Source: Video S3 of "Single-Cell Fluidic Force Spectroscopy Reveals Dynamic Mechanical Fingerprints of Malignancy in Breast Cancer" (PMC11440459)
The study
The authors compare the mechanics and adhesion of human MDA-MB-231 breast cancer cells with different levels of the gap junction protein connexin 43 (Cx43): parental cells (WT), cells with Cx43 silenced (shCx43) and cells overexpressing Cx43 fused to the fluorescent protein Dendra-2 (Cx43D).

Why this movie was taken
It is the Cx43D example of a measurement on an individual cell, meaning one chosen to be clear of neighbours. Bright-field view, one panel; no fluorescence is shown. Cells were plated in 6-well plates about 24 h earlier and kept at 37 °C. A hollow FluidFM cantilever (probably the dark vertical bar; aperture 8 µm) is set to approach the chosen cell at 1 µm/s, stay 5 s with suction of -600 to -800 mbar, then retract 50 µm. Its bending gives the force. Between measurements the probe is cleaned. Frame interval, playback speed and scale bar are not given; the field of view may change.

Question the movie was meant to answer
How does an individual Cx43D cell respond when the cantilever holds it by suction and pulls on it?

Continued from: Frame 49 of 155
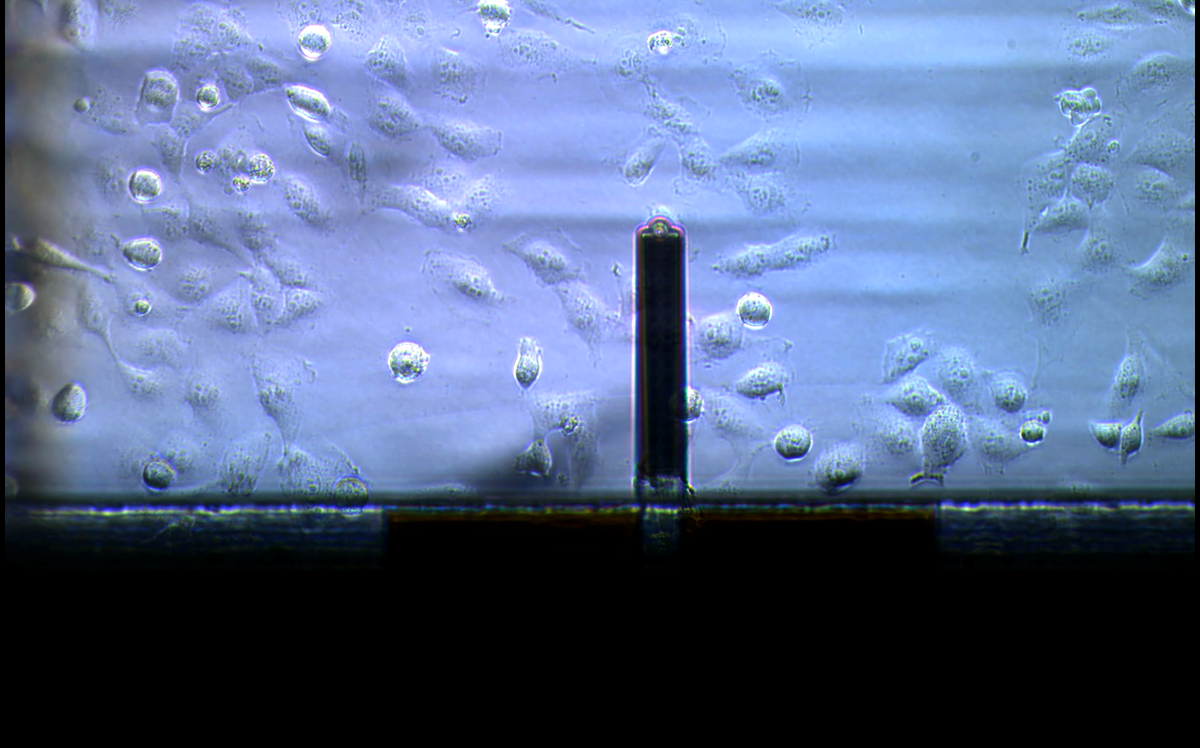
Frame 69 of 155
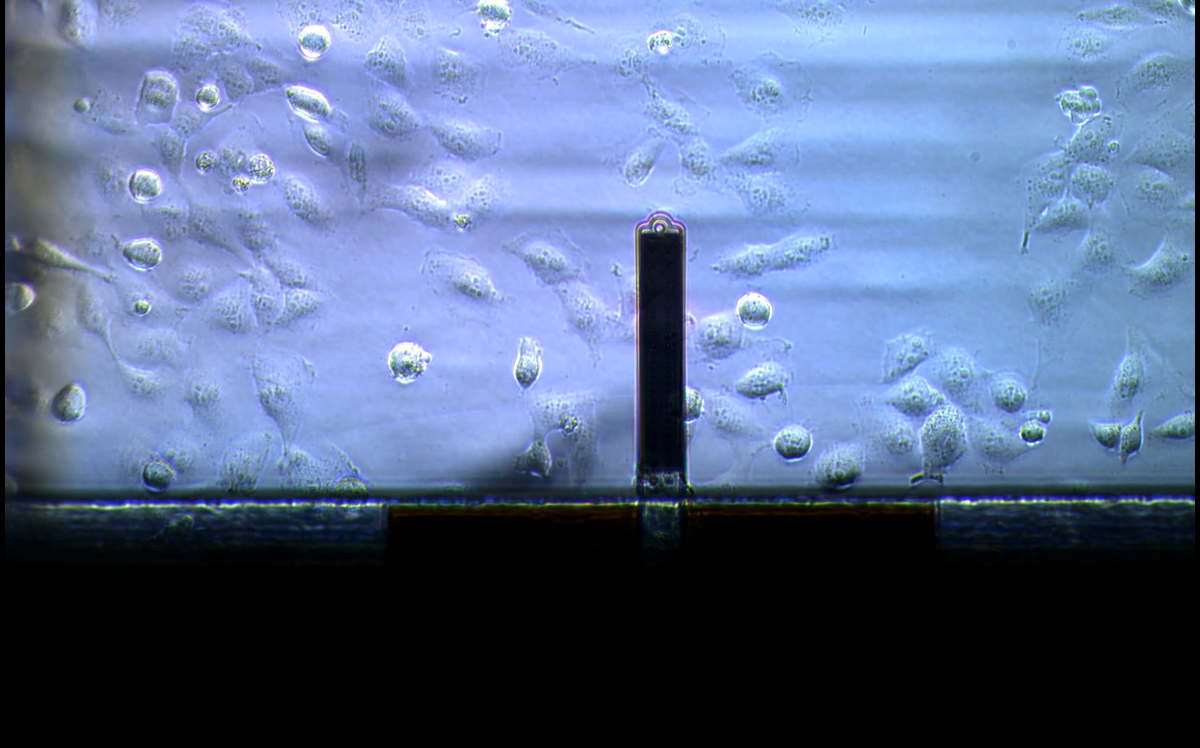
The target Cx43D cell is approached from above and has probably been met by the probe, but it shows no clear response yet. The cells stay in sharp focus and fixed in place, while the cantilever's edges and aperture ring sharpen and its tip shifts slightly forward. The probe is therefore moving vertically toward the cell plane, as expected for the approach step, which is direct evidence that it had been travelling above the layer.

This movement ends by about frame 62, and the tip then stays put. A stop at the cell surface is the likeliest reason, since approach is set to end on contact, but only cantilever bending could confirm it. The spiky margin of the target still shows beyond the tip, with no bulging or inward pull. Light contact would indent cortex and membrane mostly along the viewing axis, so it could go unseen here.

Neighbouring cells keep their outlines and processes, so any load is either absent or confined to the hidden cell. The blebbing cell far away still remodels modestly, consistent with activity independent of the probe.

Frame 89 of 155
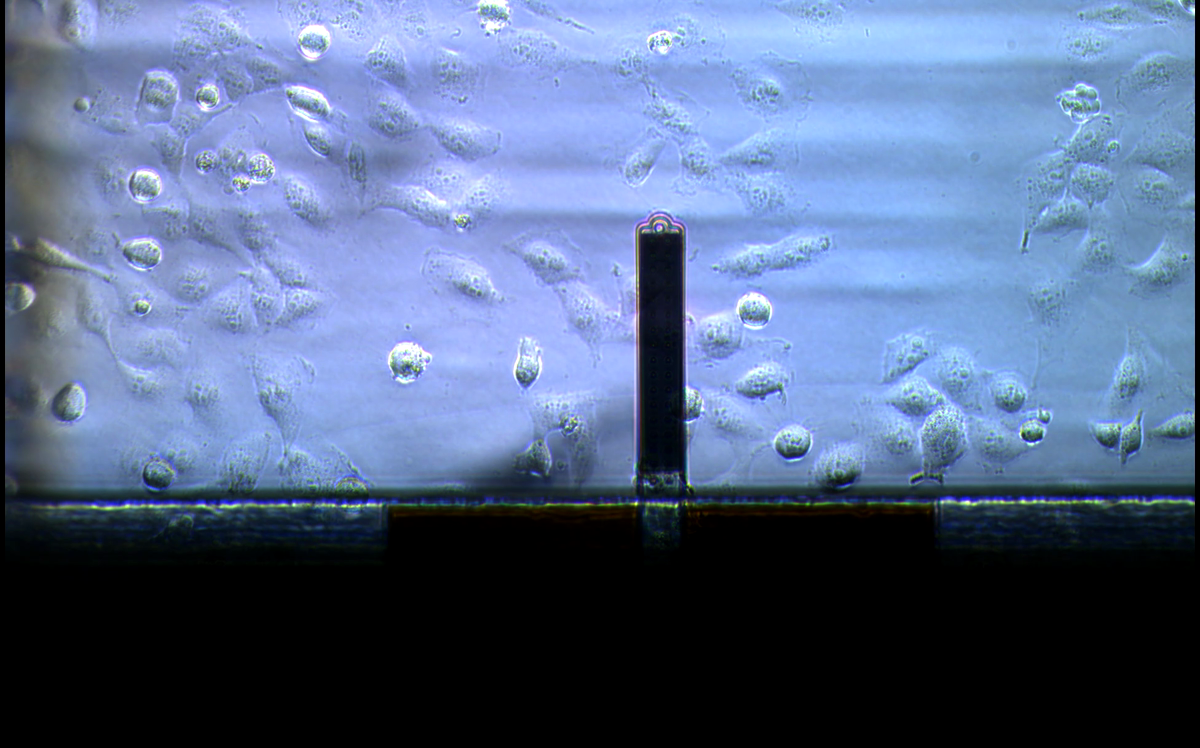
The target Cx43D cell is probably being held under the probe, and it shows no outward response to load. The cantilever stays at its lowest position for nearly the whole interval, with tip and edges steady, which fits the programmed pause under suction; its edges only begin to soften at the very end. The target's spiky margin still shows beyond the tip and is neither drawn in nor lifted, so its attachments to the substrate are holding. Suction would act mainly on the small membrane patch over the aperture, where bright-field sees little.

The spread cells next to the probe keep their outlines and processes, so no load reaches them.

The distant blebbing cell changes most: a new rounded bleb swells beside earlier ones without the cell moving, while an older lobe on its opposite side slowly shrinks. Cytoplasmic pressure probably inflates membrane freed from the cortex as a rebuilt cortex draws the older lobe in. Mixed expansion and retraction does not separate apoptosis from poor attachment. Its distance from the probe argues against a pulling response.

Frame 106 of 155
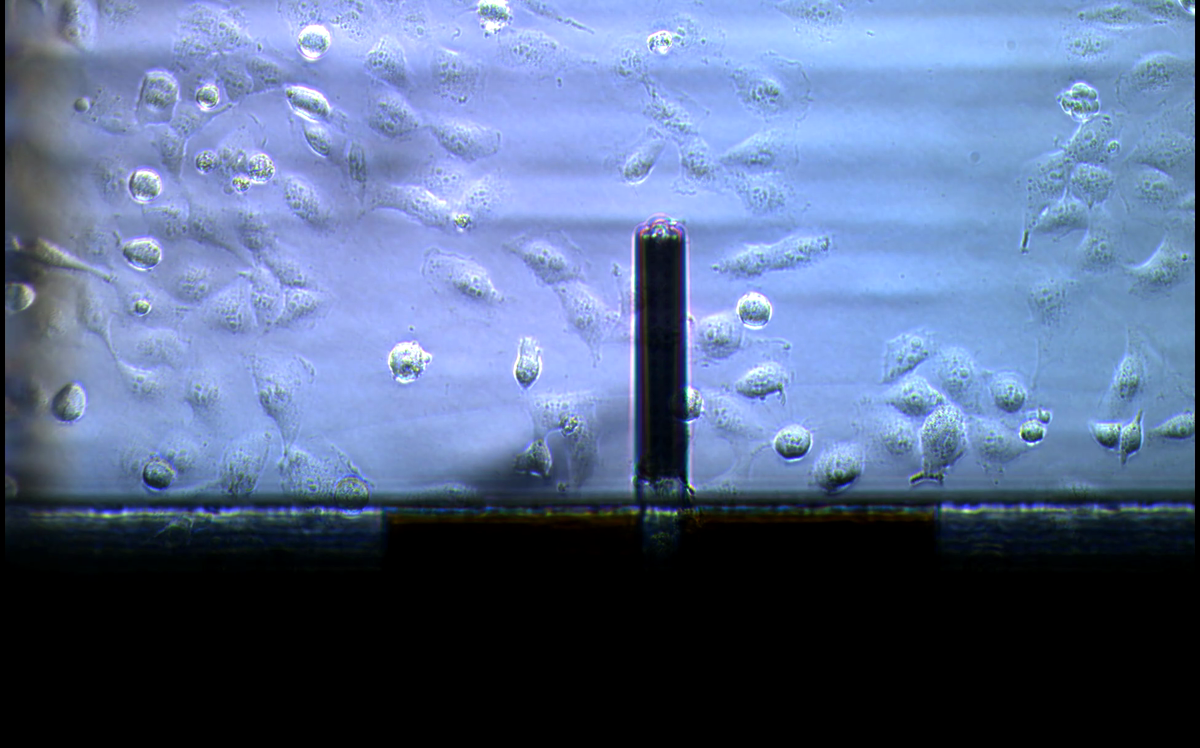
The target Cx43D cell is now being peeled off the substrate. The probe reverses its approach from the start of the interval: its edges thicken and blur and its tip draws back, while neighbouring cells stay sharp and still. Within the first few frames the spiky margin beyond the tip fades, and about frame 94 a dense knot gathers at one side of the tip, then shortens into irregular bright material along the rim. That sequence fits retraction fibres and thin edge losing their hold and recoiling toward the cell body.

A trailing strand is also seen. About frame 95 dark material swings out from under the shaft and joins the row of bead-like remnants beside it; strand and beads shorten together and are drawn beneath the shaft by about frame 101. The beads had not moved before, so they were probably tied to the cell, perhaps along retraction fibres left by its earlier movement. Suction, elastic recoil and actomyosin tension could all help to reel them in.

The elongated neighbour does not move, so the load appears confined to one cell. The hidden footprint leaves complete detachment unproven. In the distant blebbing cell, the newest bleb keeps enlarging.

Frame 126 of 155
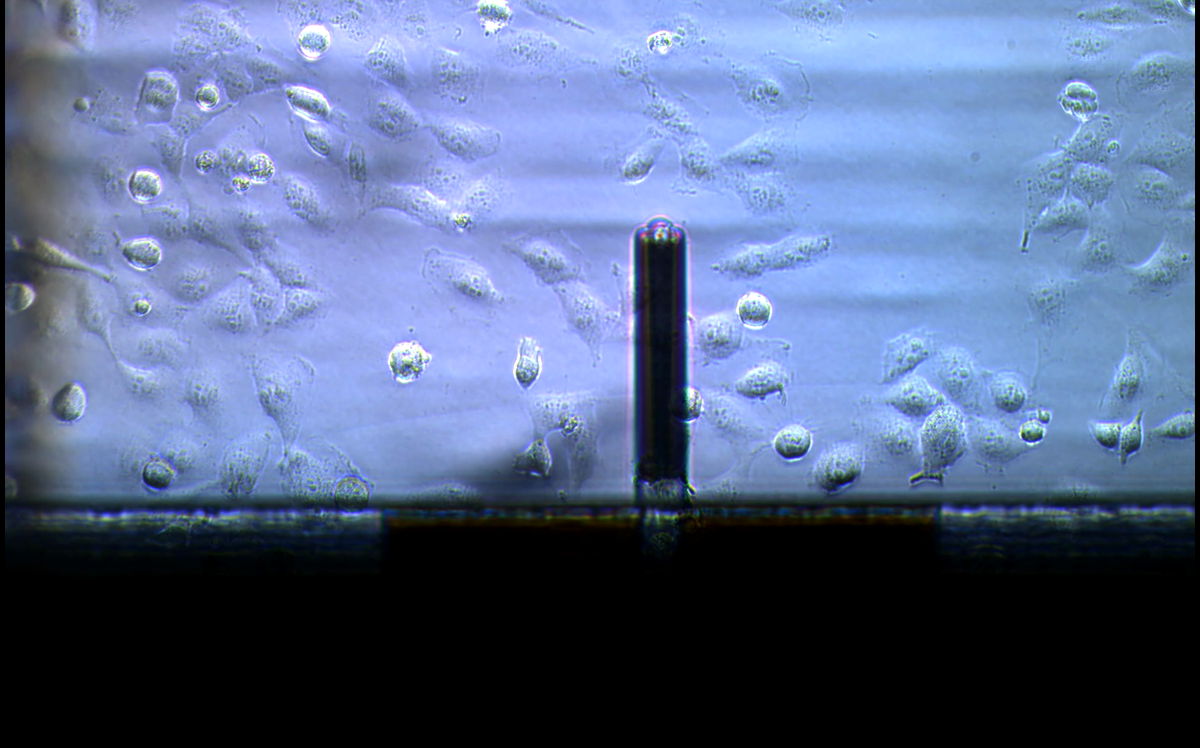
The captured Cx43D cell has probably already let go of most of its anchors and is gathering against the aperture. The irregular bright material at one side of the tip shrinks early in the interval and merges toward the aperture, which fills with granular, refractile material. If the cell is held there, losing its integrin anchors would let stretched membrane and cortex recoil, with actomyosin tension gathering the loose edge. Suction drawing cell material inward could look similar, and the tip's increasing blur would also smooth its outline.

The tip draws back further and its fringes widen until about frame 114, then stay constant, so retraction ends here. The rim material keeps shrinking after the probe has stopped, so this later change belongs to the material and not to focus. No strand to the substrate remains visible beside the shaft, although a small speck stays on the dish next to the tip. Neighbouring cells are unmoved. The shaft hides the footprint, so complete detachment remains unproven.

In the distant blebbing cell one smooth, granule-free bleb has spread across the top of the body while the lobe opposite shrinks. This is continued blebbing more than recovery, and leaves apoptosis possible.

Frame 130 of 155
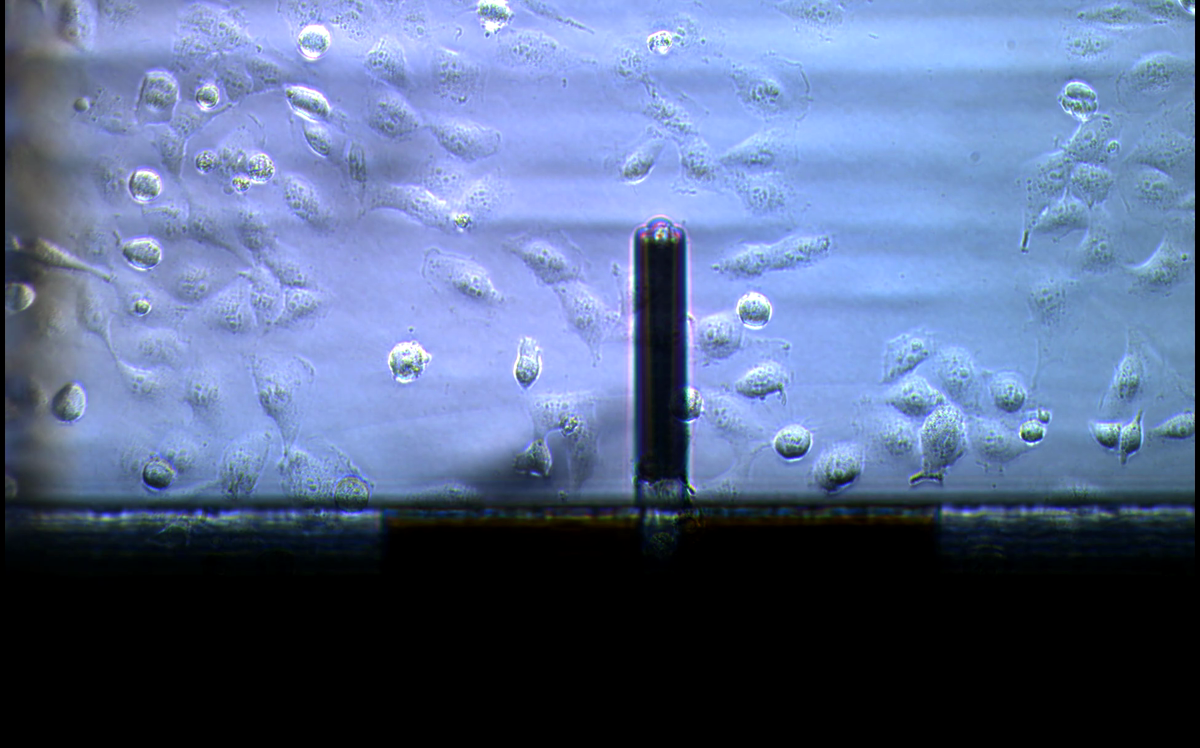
The Cx43D cells hold steady over these few frames, apart from a slow rearrangement of the material presumed to be the captured cell. The bright strip on the cantilever's rim continues to shorten slightly toward the aperture, and the refractile granules there shift, although the tip's position and blurred edges are stable. If the cell is held, its membrane and cortex are probably still relaxing or creeping inward under suction after the pull has ended. Nothing drops away and no tether to the substrate appears. Retraction is either finished or paused. The shaft still hides the footprint, so complete detachment remains unproven.

Neighbouring spread cells keep their edges and fine processes, which again fits a load confined to one cell.

The distant blebbing cell puts out no new blebs. The cleft that makes it look two-lobed is the base of its large smooth bleb, which grew from a small bulge in earlier frames, against a granular body. That history makes late division unlikely, since daughter cells form by constriction of one body and both would contain granules.

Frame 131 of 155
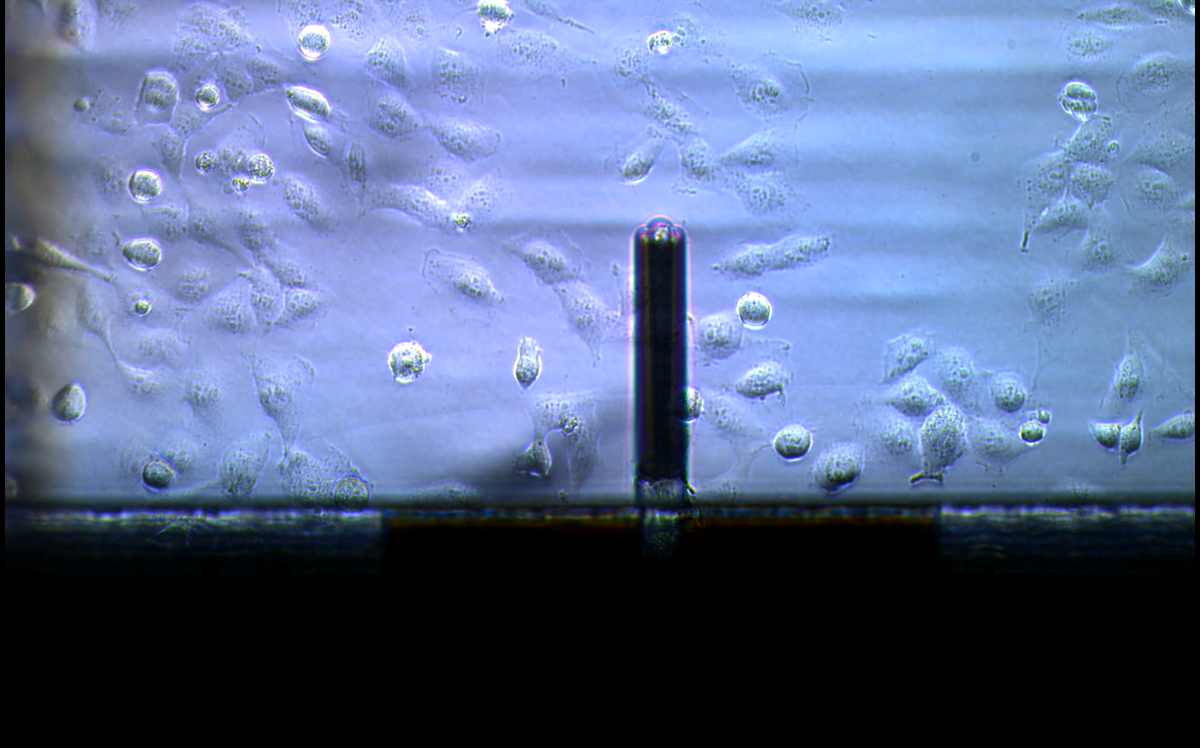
The Cx43D cells do not visibly change over this single step. The presumed captured cell keeps its compact bright material at the aperture, with no release and no visible tether. One frame is too short to register the slow inward creep seen over the previous frames, and detachment under the shaft is still unproven.

Far from the probe, spread cells keep their edges, fine processes and contacts with neighbours, so nothing suggests that load reaches them through the cell layer. A cluster of granular, rounded bodies among these cells also holds its arrangement. It could be apoptotic fragments or small rounded cells, and its stillness gives no sign of active blebbing at this moment. The cell across the gap keeps its large smooth bleb unchanged.

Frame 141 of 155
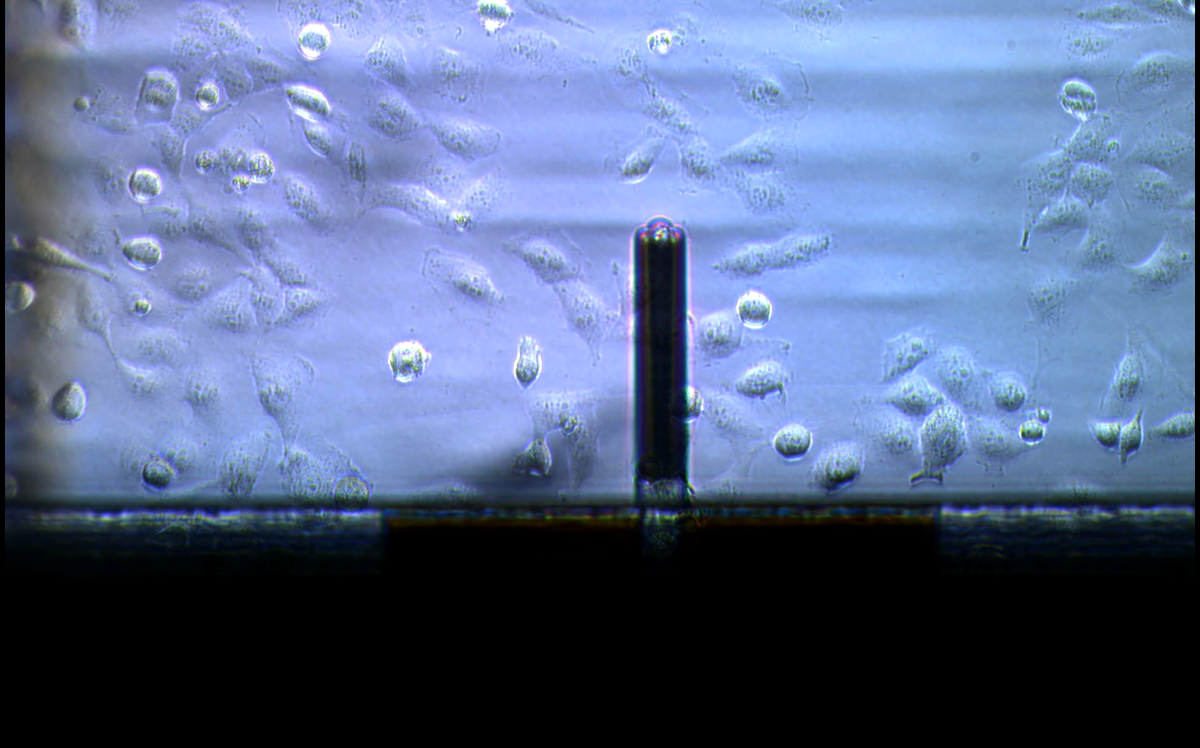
The presumed captured Cx43D cell is still slowly settling into the aperture. The last of the bright strip on the cantilever's rim fades inward and the refractile granules at the aperture rearrange, although the probe does not move and its edges barely change. This is slow creep of the held material: its membrane and cortex are probably yielding gradually to suction, or relaxing after the pull, and the frames cannot separate these. There is no release. It still cannot be seen whether the cell's hidden base has left the substrate, or how much force that took.

Nearby spread cells keep their granular bodies, thin margins and contacts, so no pull is evident through the layer. One rounded cell beside the shaft has fine, straight fibres radiating from its base. These are probably retraction fibres, adhesive strands left when a spread cell rounds up, as in mitosis or partial detachment. They suggest that at least this rounded cell remains anchored. The blebbing cell across the gap keeps its smooth bleb, which widens only slightly.

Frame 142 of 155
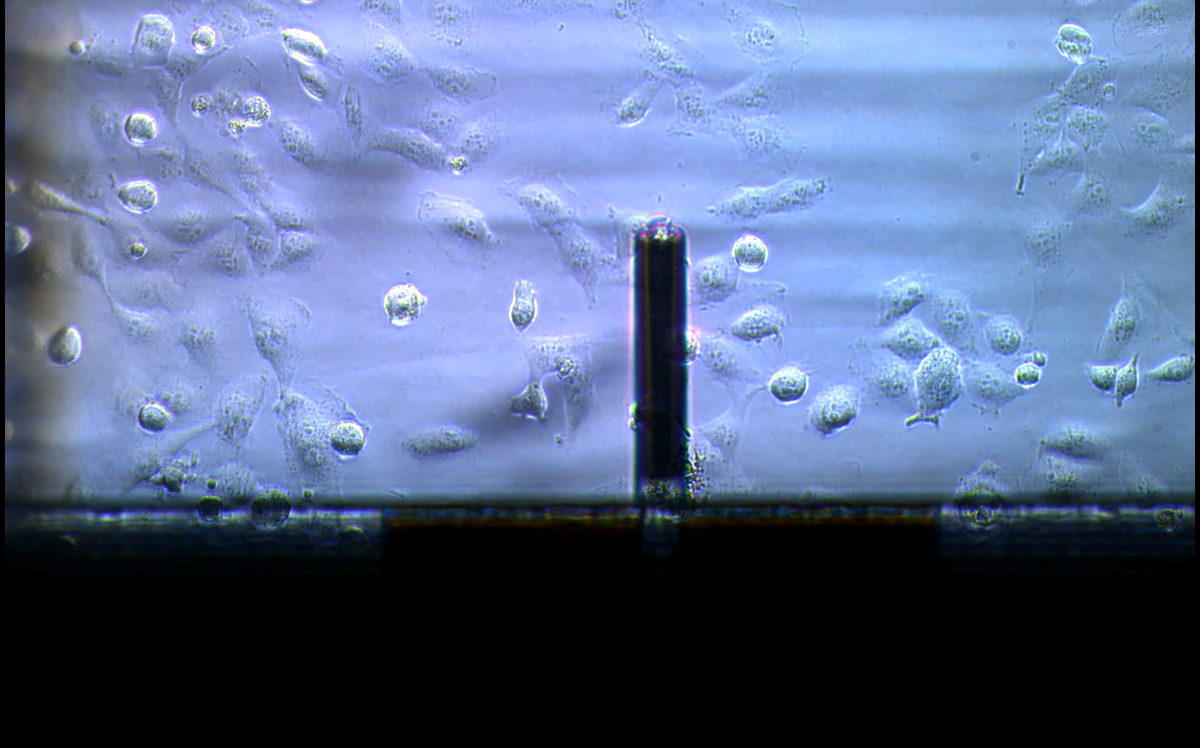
The captured Cx43D cell has probably left the substrate and is being carried by the probe. All the other cells make one large shared shift with their spacing and outlines intact, so the dish has moved, yet refractile material stays at the cantilever's aperture. It also changes form: a short bright projection now reaches the rim, which could be a loose part of the held cell swung by the flow, or simply refraction over a new background.

The patch of dish that lay beneath the free end is now exposed just beyond it, and the compact cell that stood there is gone. Its bead-like remnants are gone too. Only a few fine specks remain. This strengthens the case for detachment, left unproven in earlier notes, and suggests that the integrin adhesions and trailing strands failed before the cell body tore. The specks could be adhesion or membrane remnants, or unrelated debris.

Neighbouring spread cells keep their processes, and the rounded cells keep pace, so lifting one cell left no visible damage around it.

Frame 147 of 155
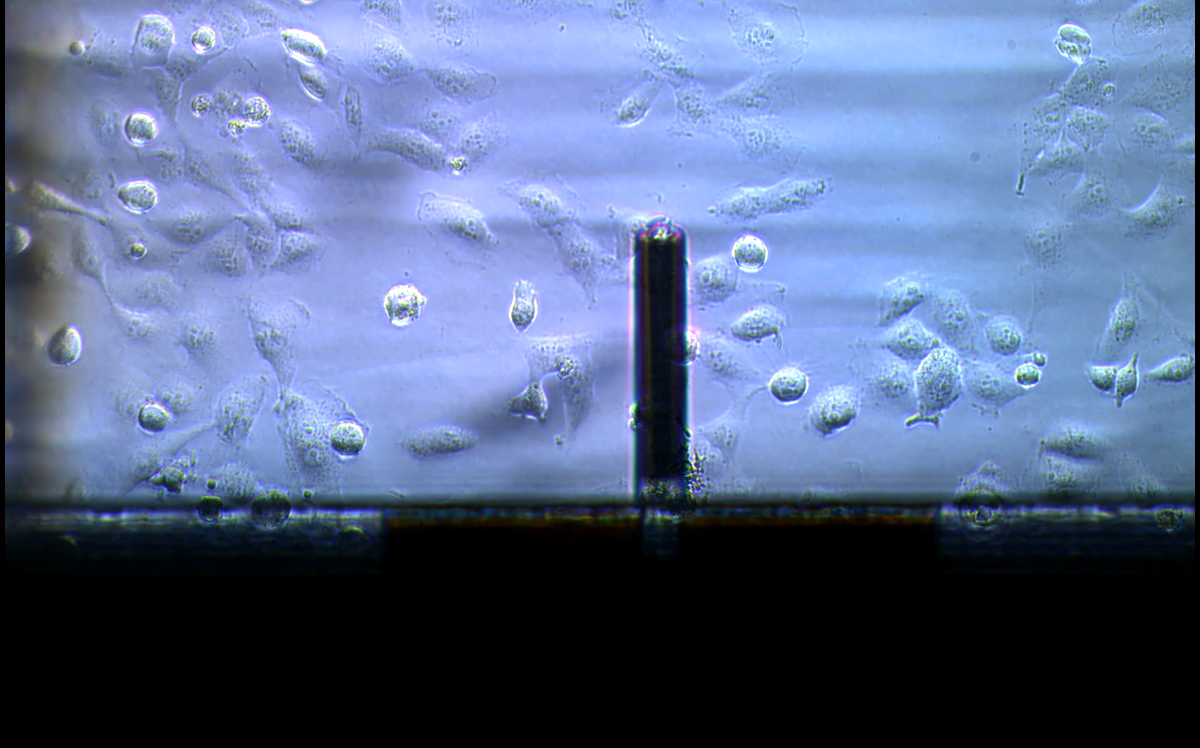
The captured Cx43D cell, if the bright material is indeed part of it, stays on the probe after the dish has stopped moving. The material at the aperture and the short projection at the rim keep their size and place, with no sagging, blebbing or release, so its cortex and membrane are probably bearing the hold without visible failure. Continued suction is the simplest explanation, though a cell can also stick to the probe after pressure is relaxed, and the frames cannot separate the two.

The remaining cells do not visibly change. A thin margin of a spread cell now lies beside the tip but is not drawn toward it, so there is no sign of a second cell being engaged. Spread cells keep their processes and contacts, the rounded cell beside the shaft keeps its fine radiating fibres, and the distant blebbing cell keeps its large smooth bleb. This stillness suggests no delayed retraction after the lift, but the interval is short.

